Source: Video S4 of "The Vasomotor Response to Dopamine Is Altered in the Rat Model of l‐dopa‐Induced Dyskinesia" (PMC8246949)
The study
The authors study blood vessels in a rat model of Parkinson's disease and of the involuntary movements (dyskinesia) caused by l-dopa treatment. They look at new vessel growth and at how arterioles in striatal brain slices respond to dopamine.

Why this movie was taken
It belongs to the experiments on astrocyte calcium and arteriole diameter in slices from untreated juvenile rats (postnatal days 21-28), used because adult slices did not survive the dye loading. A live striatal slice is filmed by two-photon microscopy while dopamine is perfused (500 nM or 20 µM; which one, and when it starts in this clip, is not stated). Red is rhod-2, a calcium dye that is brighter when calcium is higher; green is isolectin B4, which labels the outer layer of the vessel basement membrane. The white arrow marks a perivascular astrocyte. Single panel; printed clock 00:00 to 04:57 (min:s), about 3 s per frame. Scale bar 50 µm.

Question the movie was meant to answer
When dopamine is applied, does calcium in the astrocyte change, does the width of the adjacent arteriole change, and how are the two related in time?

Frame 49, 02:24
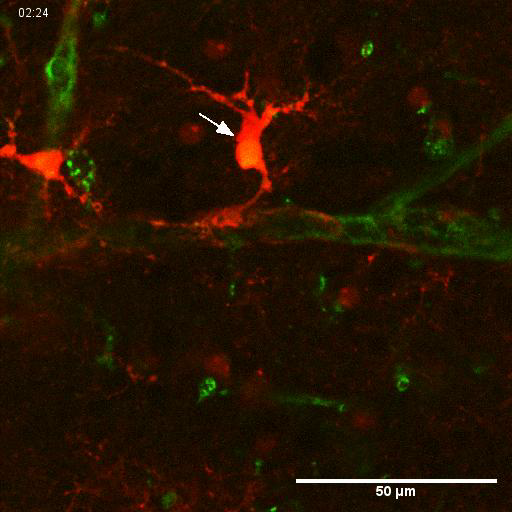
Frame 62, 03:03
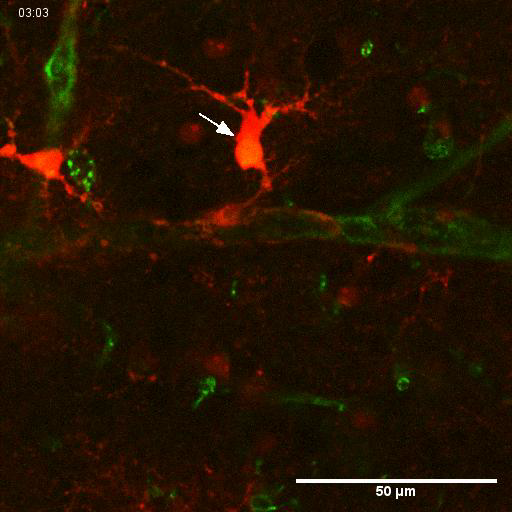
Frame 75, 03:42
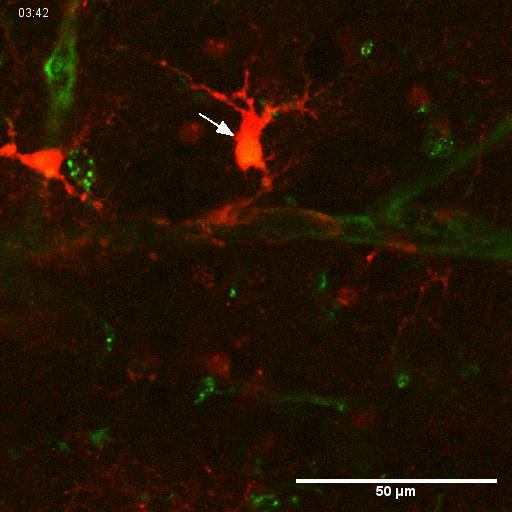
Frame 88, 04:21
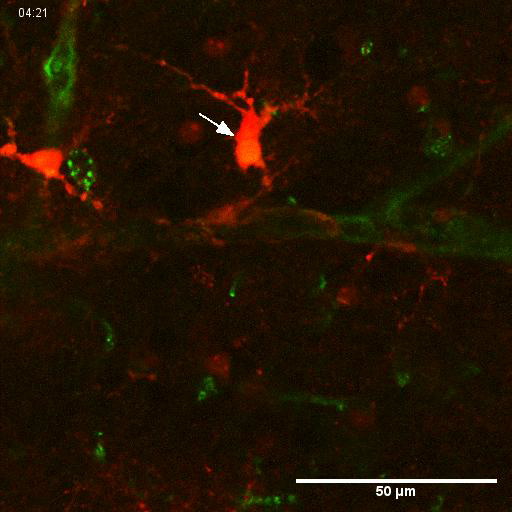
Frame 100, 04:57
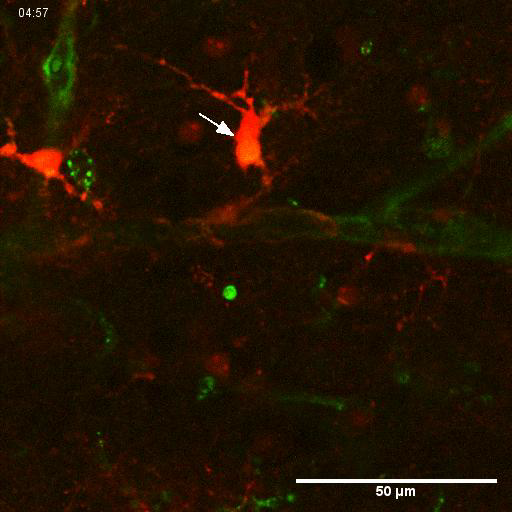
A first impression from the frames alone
A small lectin-labelled process tip becomes a bright round body within about half a minute. Seen: a small spot that persists for most of the movie with a faint short tail brightens from about 04:30 and is a round body about 3.5 µm across by 04:51-04:57. Other lectin-labelled profiles stay level or fade, which argues against a gain change or a general focal shift. Inference: this may be a microglial bulbous tip, a closing phagocytic or macropinocytic cup, or a bleb that gathers lectin-labelled membrane. A process turning end-on, or a labelled body moving into the plane, remains possible. Any link to dopamine is unknown.

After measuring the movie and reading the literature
A small lectin-stained spot becomes a ball
In a living slice of rat brain, one small stained spot, probably part of a microglial process, turned into a bright solid ball about 4 micrometres across within about 27 seconds, but a single optical plane cannot tell whether the ball formed there or slid into view.

No test available here settles the cause: there is one plane, no microglial marker, and one event. A rigid-ball test added on review came out partly against my preferred reading, so I have narrowed it.

One of about 40 measured lectin profiles, a spot below the arteriole present since frame 1, turns into a filled ball about 4 µm across in nine frames, or 27 seconds. Its signal rises about six-fold from the preceding level, or 4.4-fold from frames 1-5, while others stay level or fade (ratios 0.23-1.34 against 5.90). Image shift, repeated frames and gain do not explain it. The observation is real.

The sequence is seen: a tail brightens, a clump forms above the tip, a dimmer dome appears behind it, and the parts merge while the tail disappears. There is no rim or hollow, which speaks against a closing engulfment cup, particularly since slices were in clean solution after dye loading.

Two accounts remain close. Condensation of a process tip or veil (about 45%) suits the vanishing tail, the off-centre core and the visible folding of two other profiles here and one in Video S3. Entry of a pre-formed bulb (about 40%) is supported by three measurements. The tail supplies only about 15% of the gained signal. Stable round bodies exist in Video S3. And a 1.9 µm-radius sphere rising steadily by about 0.17 µm per frame fits frames 98-100 well (R2 0.92-0.96) and frames 92-97 less well (0.72-0.85), where a free ellipse reaches 0.89-0.94. Slow focus change is also present, without a step at onset.

Microglial identity is inferred from the label, which marks live microglia as well as vessels (PMC5783715). Video S3 has no second case, 0 of 1 testable movies. Dopamine's role is untestable without an onset time or vehicle movie.

Figure 5C shows the spot 'Before DA' and the ball 'After DA', unremarked. The Supplementary Methods and both tables do not address it, nor do the text passages retrieved. Rounded phagosomes at microglial branch tips are known (PMC9674339), though ours lacks a lumen. What is left as new is the timing of a single event in one plane, whose cause is open: of modest interest.

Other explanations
(1) A pre-formed bulb moved into the plane, about 40%. For: a homogeneous sphere of radius 1.9 µm with one free depth per frame fits with R2 0.72-0.85 in f92-97 and 0.92-0.96 in f98-100, and the fitted depth falls without reversal from 2.1 to 0.6 µm, about 0.17 µm per frame. A per-frame free ellipse with seven parameters does better in f92-97 (0.89-0.94) but hardly better in f98-100 (0.94-0.97), so asymmetry is real early and slight late. Most signal comes from out of plane; slow focus change occurs in the field; bright round bodies stable for 100 frames exist in S3. Against: early asymmetry, eccentric core, vanishing tail. A lumpy or tilting body could give these too. A whole-field shift is unlikely, since 0 of the other profiles rose comparably.
(2) Bleb or swelling of a dying process, about 8%. For: acute slice, laser exposure, dye toxic to adult slices. Against: brightness per pixel rises, whereas swelling should dilute a surface label.
(3) Phagocytic or macropinocytic cup closing, about 5%. Against: no ring or lumen in f91-100; slices were placed in clean aCSF after dye incubation. Uptake of lectin-coated debris not excluded.
(4) Gain, registration, bleaching or repeated frame, about 1%. Against: checks.
(5) Lectin aggregate drifting in, about 1%. Against: arises where a labelled profile was present from frame 1.

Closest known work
Nearest opened: PMC5783715 (keyword passages): isolectin B4-labelled microglia in live rat and mouse acute slices, processes extending, retracting and converging on damage. Same: label and preparation. Differs: hippocampus, minutes-scale; bulb formation not found by the word 'bulb'.
PMC9674339 (opened, keyword passages): zebrafish microglia form phagosomes at tips of branches about 20 µm long; almost 60% of cups close. Same: rounded structure at a tip. Differs: a cup round a visible corpse, 3D imaging; ours has no lumen.
PMC4634193 and PMC11208608 (opened, word searches only, no match for bulb or related terms). PMC13380708 (abstract opening only): two-photon microglial phagocytosis in slices.
From memory, untested: bulbous microglial tips near injury and after NMDA or ATP. Left as new: only the timing of one event, with uncertain cause. No paper on dopamine driving it was found.

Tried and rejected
Rejected: gain, bleaching, lateral drift, repeated frames; ring or lumen (the same display does show loops in other profiles); rhod-2 rise. Not rejected: rigid sphere entering the plane. The sustained-brightening scan ranked this event first (136.6; next 73.8 here; best 55.6 in S3). S3 candidates viewed at (129,76), (283,100), (207,155) and (25,309) were stable bodies, a bright strand or a shifting veil, 0 of 4 a new ball. The sphere model used assumed blur values and coarse grids, and single fits of the ellipse gave unstable sizes at f94-95, so only its fit quality is used.

